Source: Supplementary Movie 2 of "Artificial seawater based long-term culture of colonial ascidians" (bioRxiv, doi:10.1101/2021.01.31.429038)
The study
The authors built an inland recirculating aquarium to breed the colonial ascidian Botrylloides diegensis on glass slides. A colony consists of genetically identical individuals (zooids, 2-3 mm long, each with an oral siphon) embedded in a gelatinous tunic with a shared vascular system. Colonies reproduce asexually by budding in cycles of about a week at 22 °C. The authors also ask whether bacteria in the water matter to the animals.

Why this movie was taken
It belongs to the bacteria experiments and shows the uninoculated condition, with no bacteria deliberately added. Recording starts when the colony is moved from the recirculating system into uninoculated artificial seawater. It is a single-view colour time-lapse of a slide, with no fluorescent marker. The methods describe a Raspberry Pi camera, a Petri dish with flow-through water and one picture every 15 min; the frame count does not match this interval exactly, so use the printed clock (0 to 67 h). Scale bar 5 mm. The scratched number is a slide label.

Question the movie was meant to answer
What happens to the zooids and the rest of the colony, and when, after transfer to uninoculated artificial seawater?

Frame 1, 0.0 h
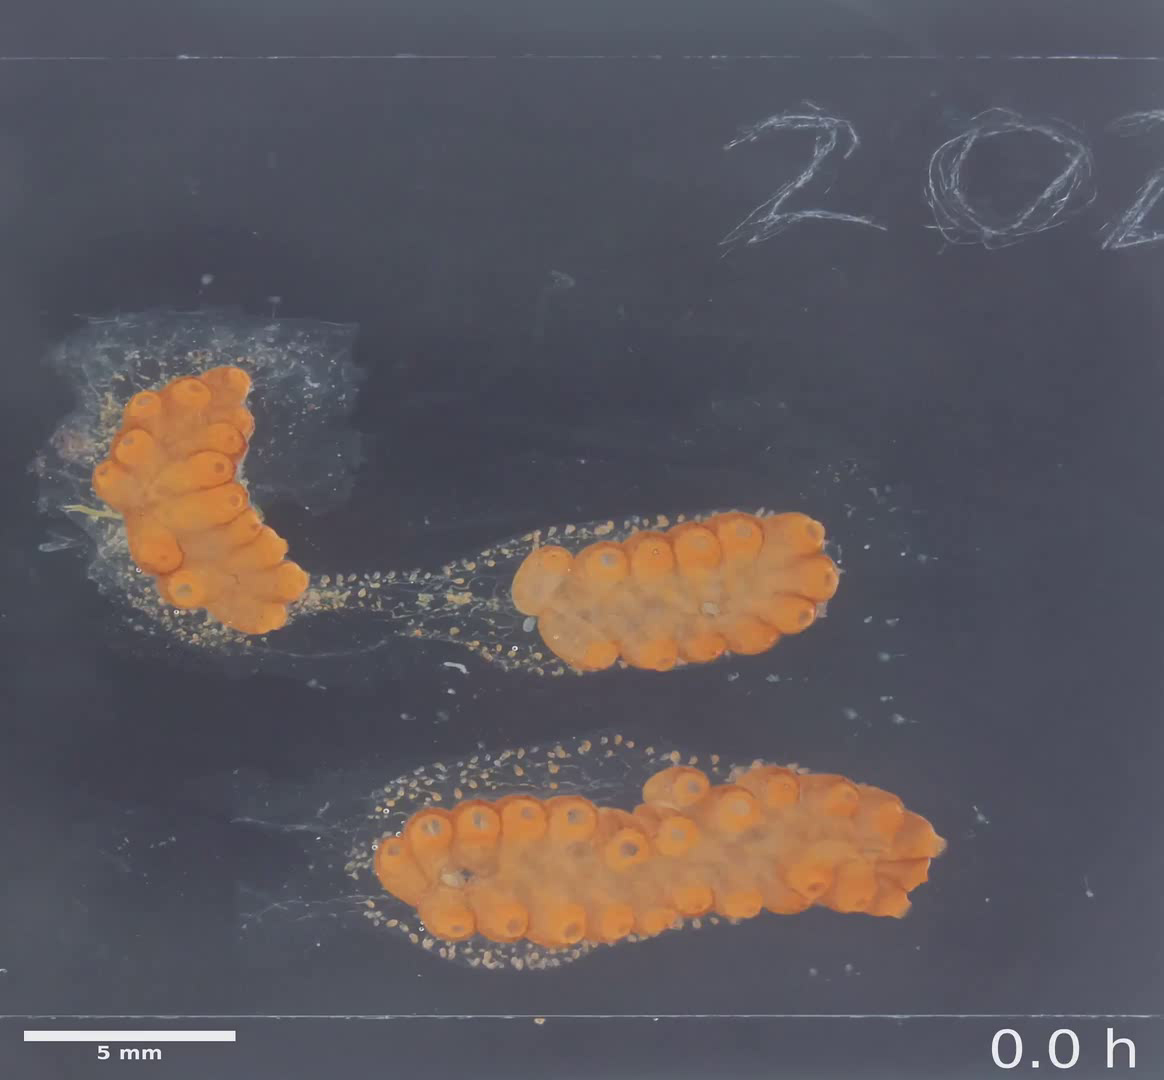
This is a *Botrylloides diegensis* colony of dozens of genetically identical zooids, packed into three elongated groups. Each zooid draws water through its own oral siphon, and in living ascidians cilia on the pharyngeal gill slits drive that flow through a mucus net that traps food. The zooids stand in rows on either side of each group, siphons toward the margin, an arrangement that in botryllids lets them discharge into a shared cloacal space along the middle. Around them the transparent tunic carries blood vessels ending in bulb-shaped ampullae, which in related species contract, help move blood and anchor the colony. A vessel-and-ampulla bridge joins two groups; no link to the third is evident.

Normally each generation of zooids is resorbed about weekly as its buds take over. The experiment asks whether this organisation survives transfer to seawater without added bacteria, so stress must be told apart from scheduled takeover.

At transfer the colony looks healthy. The zooids are plump and evenly pigmented, many siphons are open with dark lumens, and none is visibly collapsing, so takeover is not under way. The ampullae are most abundant beside the zooids and sparse in the hazy outer tunic around the curved group, possibly older, partly vacated tunic. Buds cannot be resolved, and one frame cannot show pumping or blood flow.

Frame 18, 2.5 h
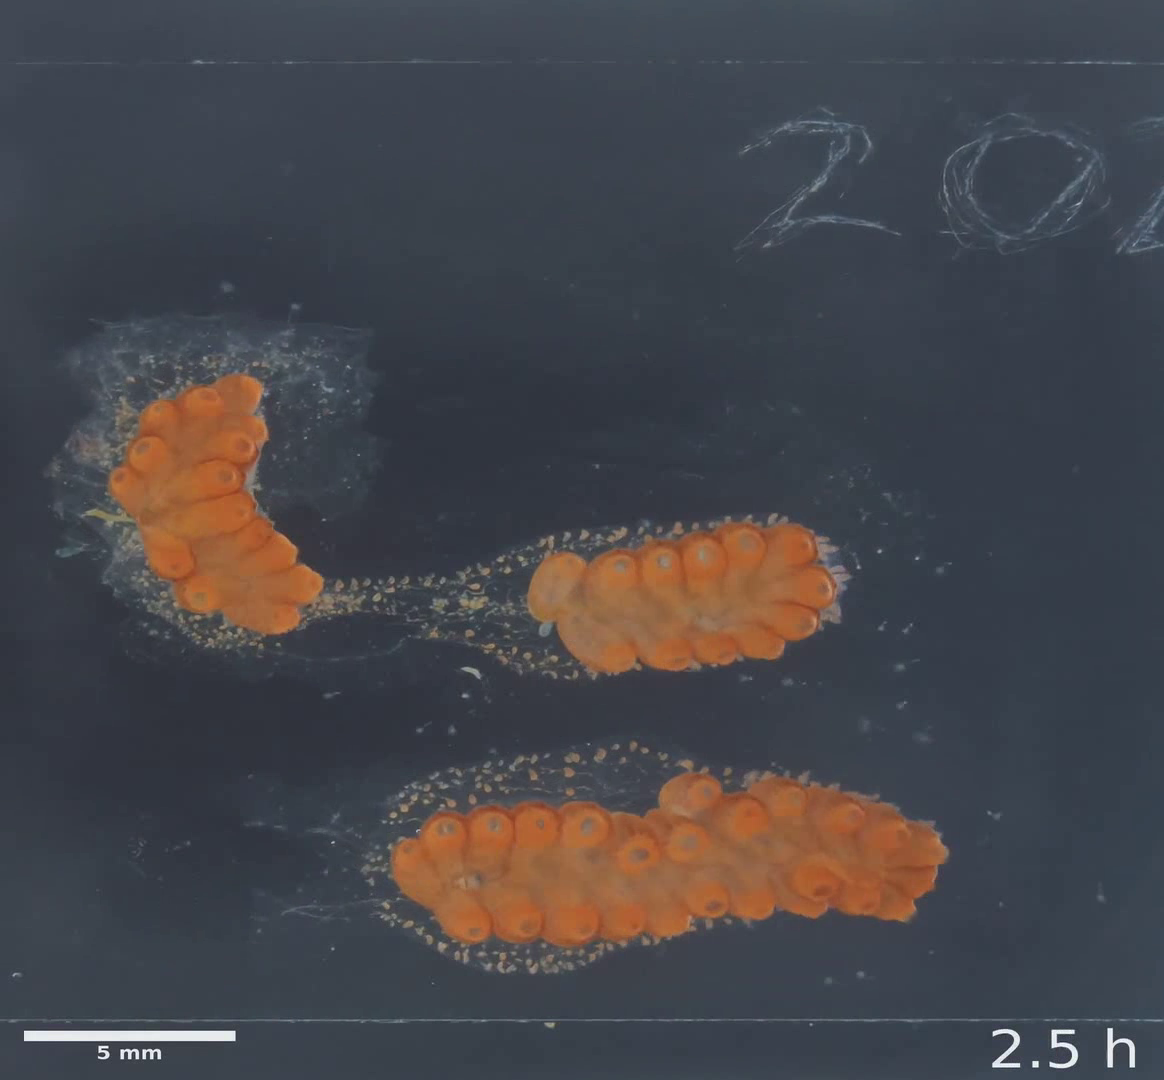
The zooids at one end of the colony are drawing back from its margin, probably an early response to the transfer or new water flow, while the colony as a whole stays intact. At the rounded end of the middle group, finger-like ampullae show past the siphons by 0.5 h and more fully by 2.5 h. Measured against marks on the slide, the zooid edge there has receded by roughly 0.3-0.4 mm, and the ampulla tips lie near its former position, so the zooids have mainly uncovered ampullae that lay beneath them. Some ampulla extension could contribute. The corresponding end of the lower group has receded similarly, and ampullae show more clearly along its upper margin.

Body-wall muscle contraction could do this within an hour; takeover is unlikely, as no zooid is collapsing. Individual siphons widen and narrow without a trend, showing living, responsive zooids. The vascular bridge persists. The deeper pigmentation accompanies a lighting change and is not evidence of stress.

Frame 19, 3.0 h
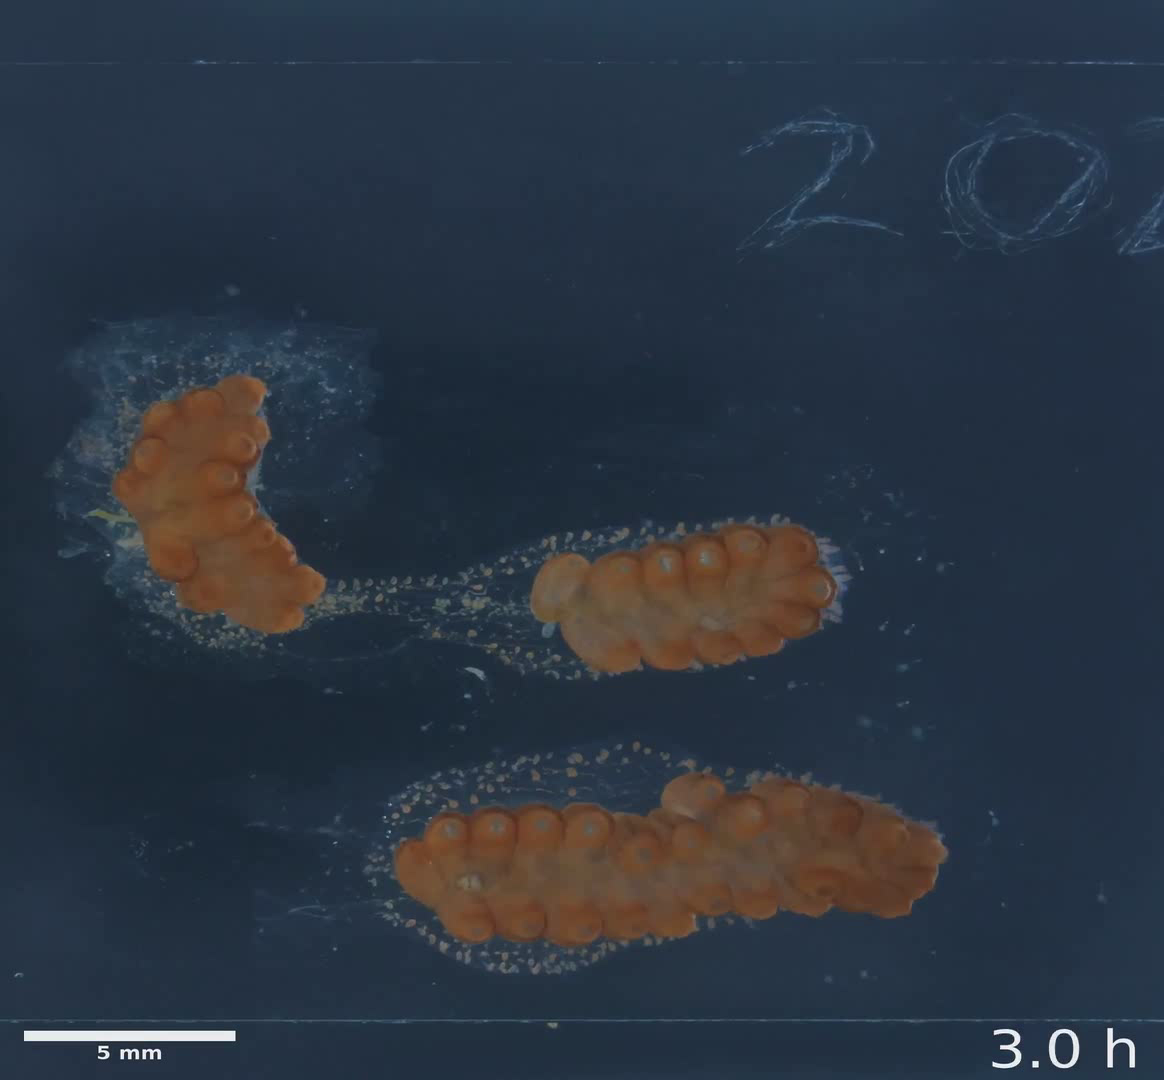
The colony holds the posture it took after transfer, so the early withdrawal of zooids from the margin has levelled off rather than progressing toward collapse. At the rounded end of the middle group, the zooid edge and the fringe of exposed ampullae keep nearly the same position relative to marks on the slide. A quick contraction that is then held would fit this better than ongoing tissue loss.

Siphons still adjust individually. One in the lower group that was wide open with a fluted rim now looks narrower, while several along the upper row of the middle group keep clear openings. Many others look less distinct, especially in the curved group, but the dimmer light prevents calling this a colony-wide closure, and the duller body colour is no evidence of pigment loss.

Zooid outlines remain full and the vascular bridge is intact. After three hours, neither takeover nor degeneration is visible.

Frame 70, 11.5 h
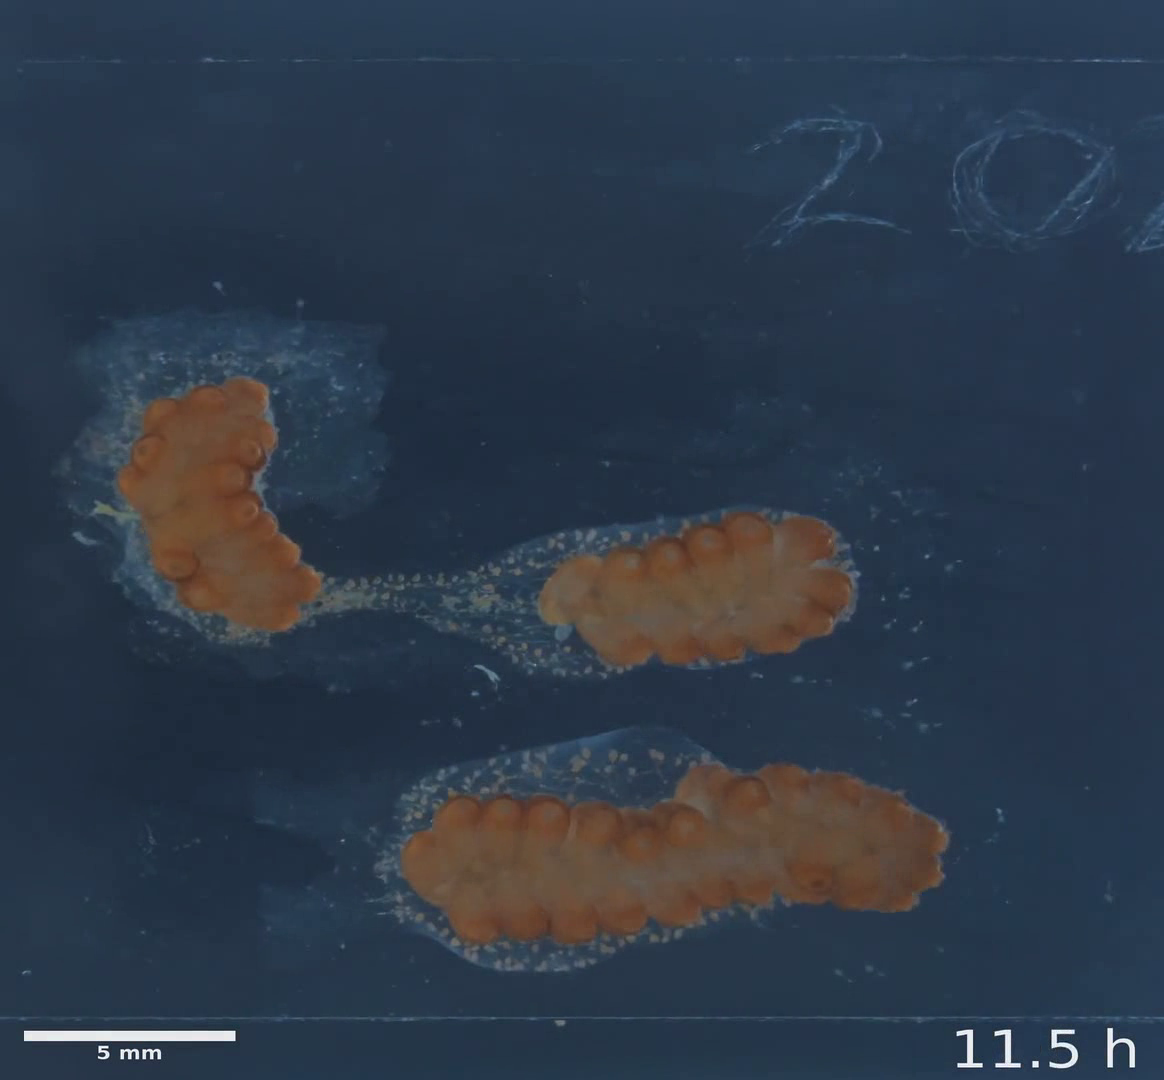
Many siphons along the upper rows of the middle and lower groups narrow, probably reducing feeding flow, and some ampullae pull back inside the tunic. The lumens become smaller and paler from about 5.5 h on, but several stay visible at 11.5 h in both rows. Single zooids also contract into darker domes at one moment and show an opening again within half an hour to an hour, as two neighbours in the lower group do near 9.5-10.5 h, so this is intermittent closing by responsive animals rather than one lasting shutdown. Several siphons in the curved group and one low in the lower group stay distinct throughout.

Above the lower group, the outermost ampullae withdraw by about 0.2-0.3 mm, and a clear tunic rim is now visible beyond them. Ampulla contraction or lower blood filling is likely, though tunic swelling or a change in its clarity may also help expose the rim.

At the rounded end of the middle group, zooids move outward by about 0.2 mm and cover much of the ampulla fringe, while a cleft opens between neighbours. This partial reversal supports contraction rather than tissue loss earlier. The curved group's bridge end draws back slightly. Zooids remain full and the vascular bridge persists, so takeover is still not evident.

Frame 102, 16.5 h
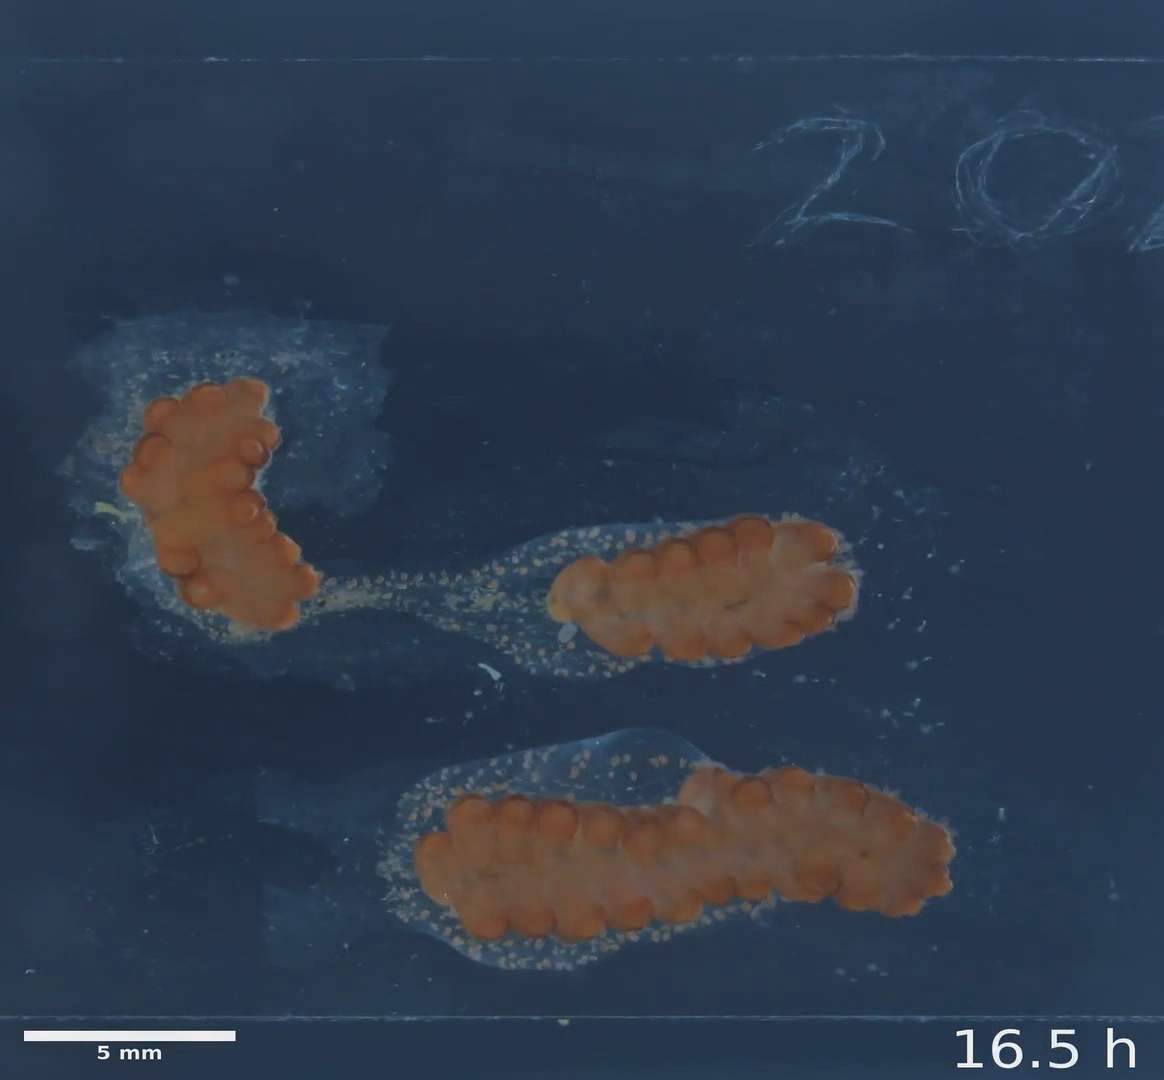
The colony keeps closing down, and its zooids now slowly draw in at the ends facing the broad ampulla-filled tunic. Allowing for slide drift, the lower group's end has receded by about 0.25 mm and the bridge end of the middle group by about 0.2 mm. The opposite ends hold or edge outward, so this is local retraction, probably sustained muscle contraction or loss of body volume, rather than uniform shrinkage.

Between about 13 and 16.5 h most siphons left open in the upper rows of the middle and lower groups lose their clear lumens. Closure is not complete: the lower group's most persistent siphon narrows but keeps a small ring to about 16 h and blurs only at 16.5 h, and at least one in the curved group stays ringed. Feeding flow has probably fallen further. The animals have been in dim light since 3 h, so a nightly lull is as possible as stress. In the related Botryllus, siphon movements also wane late in a zooid's life and stop at takeover [PMC9720745].

Dark slits appear on the midline of the middle group by about 13 h and of the lower group by 14-15 h, close to where pale-lipped, dark openings lay at transfer. They are probably common cloacal openings, though folds between contracting zooids are possible. The neighbours at the middle group's rounded end also separate further.

The ampullae and vascular bridge persist, and no zooid is visibly collapsing, so takeover is still not evident.

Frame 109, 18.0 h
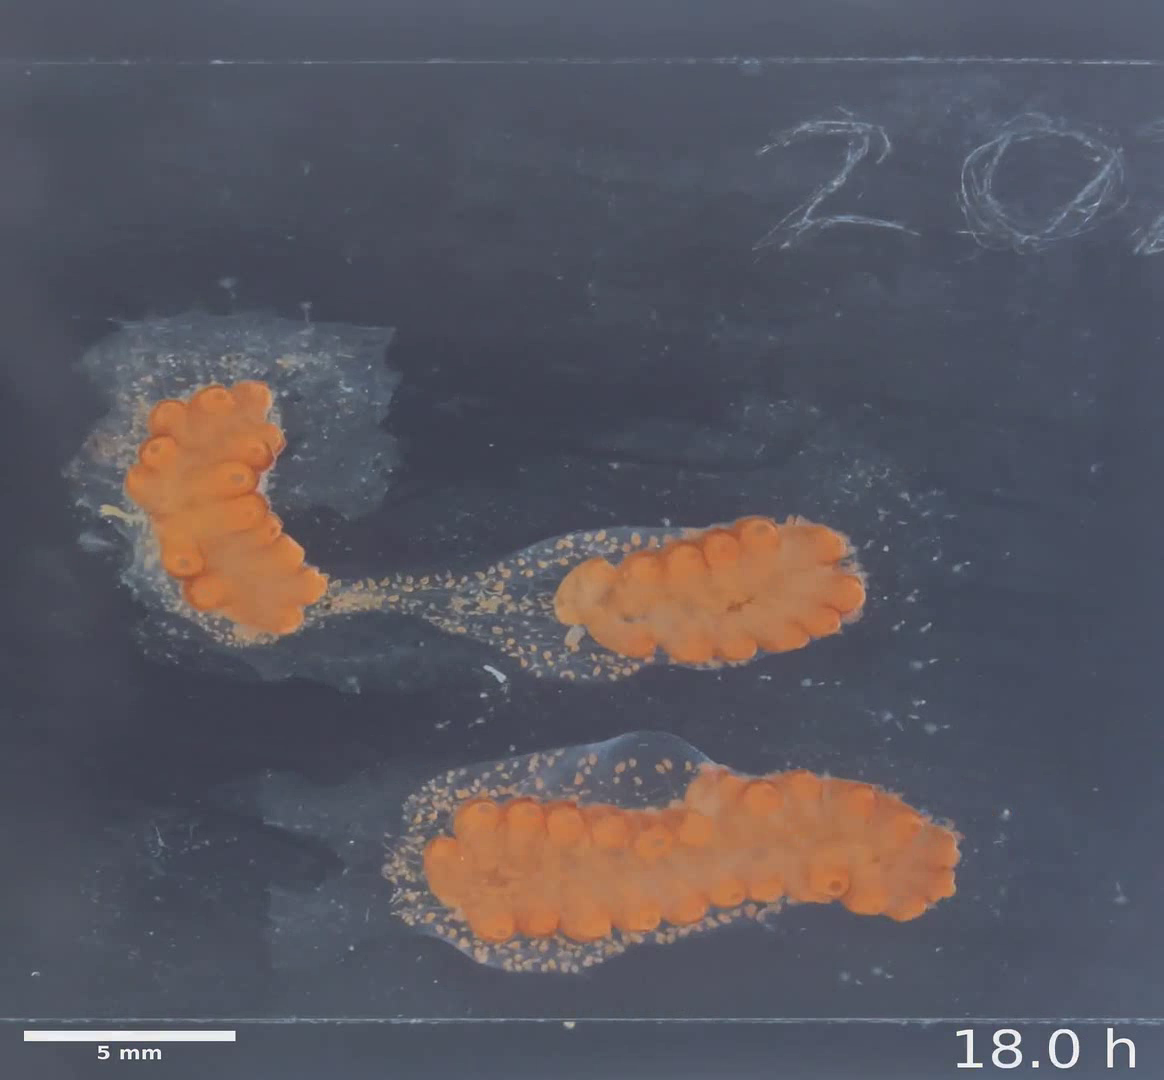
Some zooids open their siphons wider again, so the overnight closing is at least partly reversible and these animals still have working siphon muscles. The clearest case is the lower group's persistent siphon, which had narrowed to a small ring and blurred at 16.5 h: it is ringed again at 17.0 h and has a wide, dark, rimmed lumen by 17.5 h. More siphon rims then appear in the curved group and a few in the other groups. The light is already rising slightly by 17.0 h and jumps at 17.5 h, so reopening may follow the light or a daily rhythm, and brighter light may simply reveal some of these openings. Many others still look like closed domes, so feeding flow has probably recovered only in part.

Allowing for slide drift, zooid margins and ampullae hold position, and the retraction seen earlier has paused. The middle group's midline slit stays dark under the new lighting, so it is a real opening or fold. The brighter body colour is no evidence of recovery, and no zooid is visibly collapsing.

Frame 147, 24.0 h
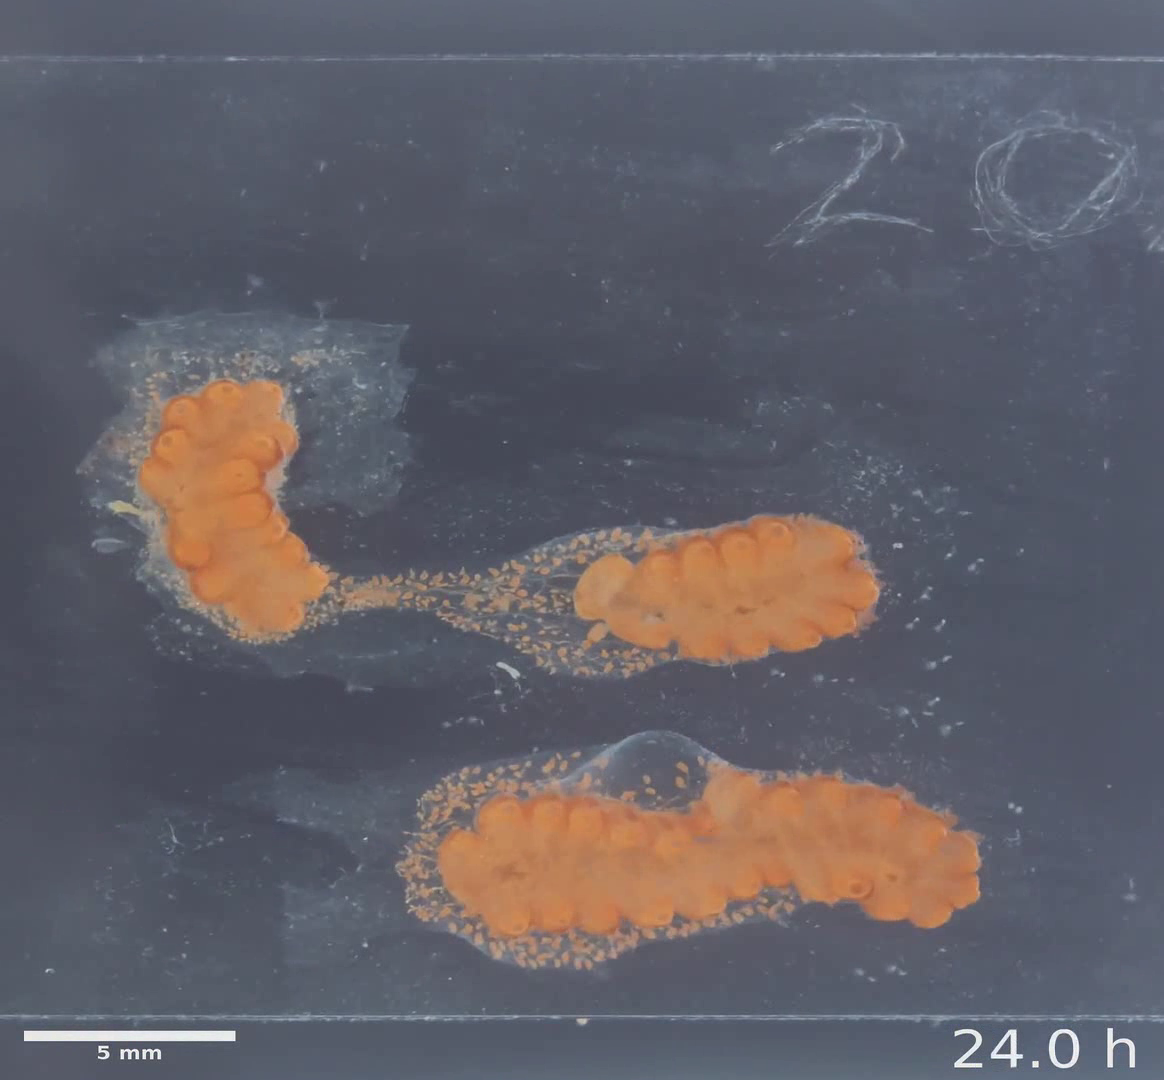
The colony's ampullae fill with pigmented blood, while the zooids open more of their siphons and then narrow many again. Over the vessel bridge, the share of the area taken up by well-filled ampullae rises from about 7% at 18 h to 17% at 24 h under similar light, and ampullae again reach the tunic margin beside the lower group's clear dome, though few lie inside it. Blood has probably shifted into the periphery. In Botryllus, ampullae swell with cells, phagocytes among them, as zooids approach takeover [PMC9720745], so this may be an early sign of generation change, although a local shift of blood would look the same.

Dark siphon lumens are clearest at about 20-23 h, especially in the curved group. By 24 h several are faint rings or domes, while the most persistent siphon in the lower group keeps its rim, so feeding looks intermittent rather than steadily recovering or failing.

Corrected for slide drift, the two zooid groups facing each other across the bridge draw back, the curved group by about 0.2 mm and the middle group by about 0.1 mm, while the far end of the lower group edges outward by about 0.2 mm. The clefts at the middle group's rounded end partly close, which favours reversible changes in muscle tone or body volume over tissue loss. No zooid is visibly collapsing after a day.

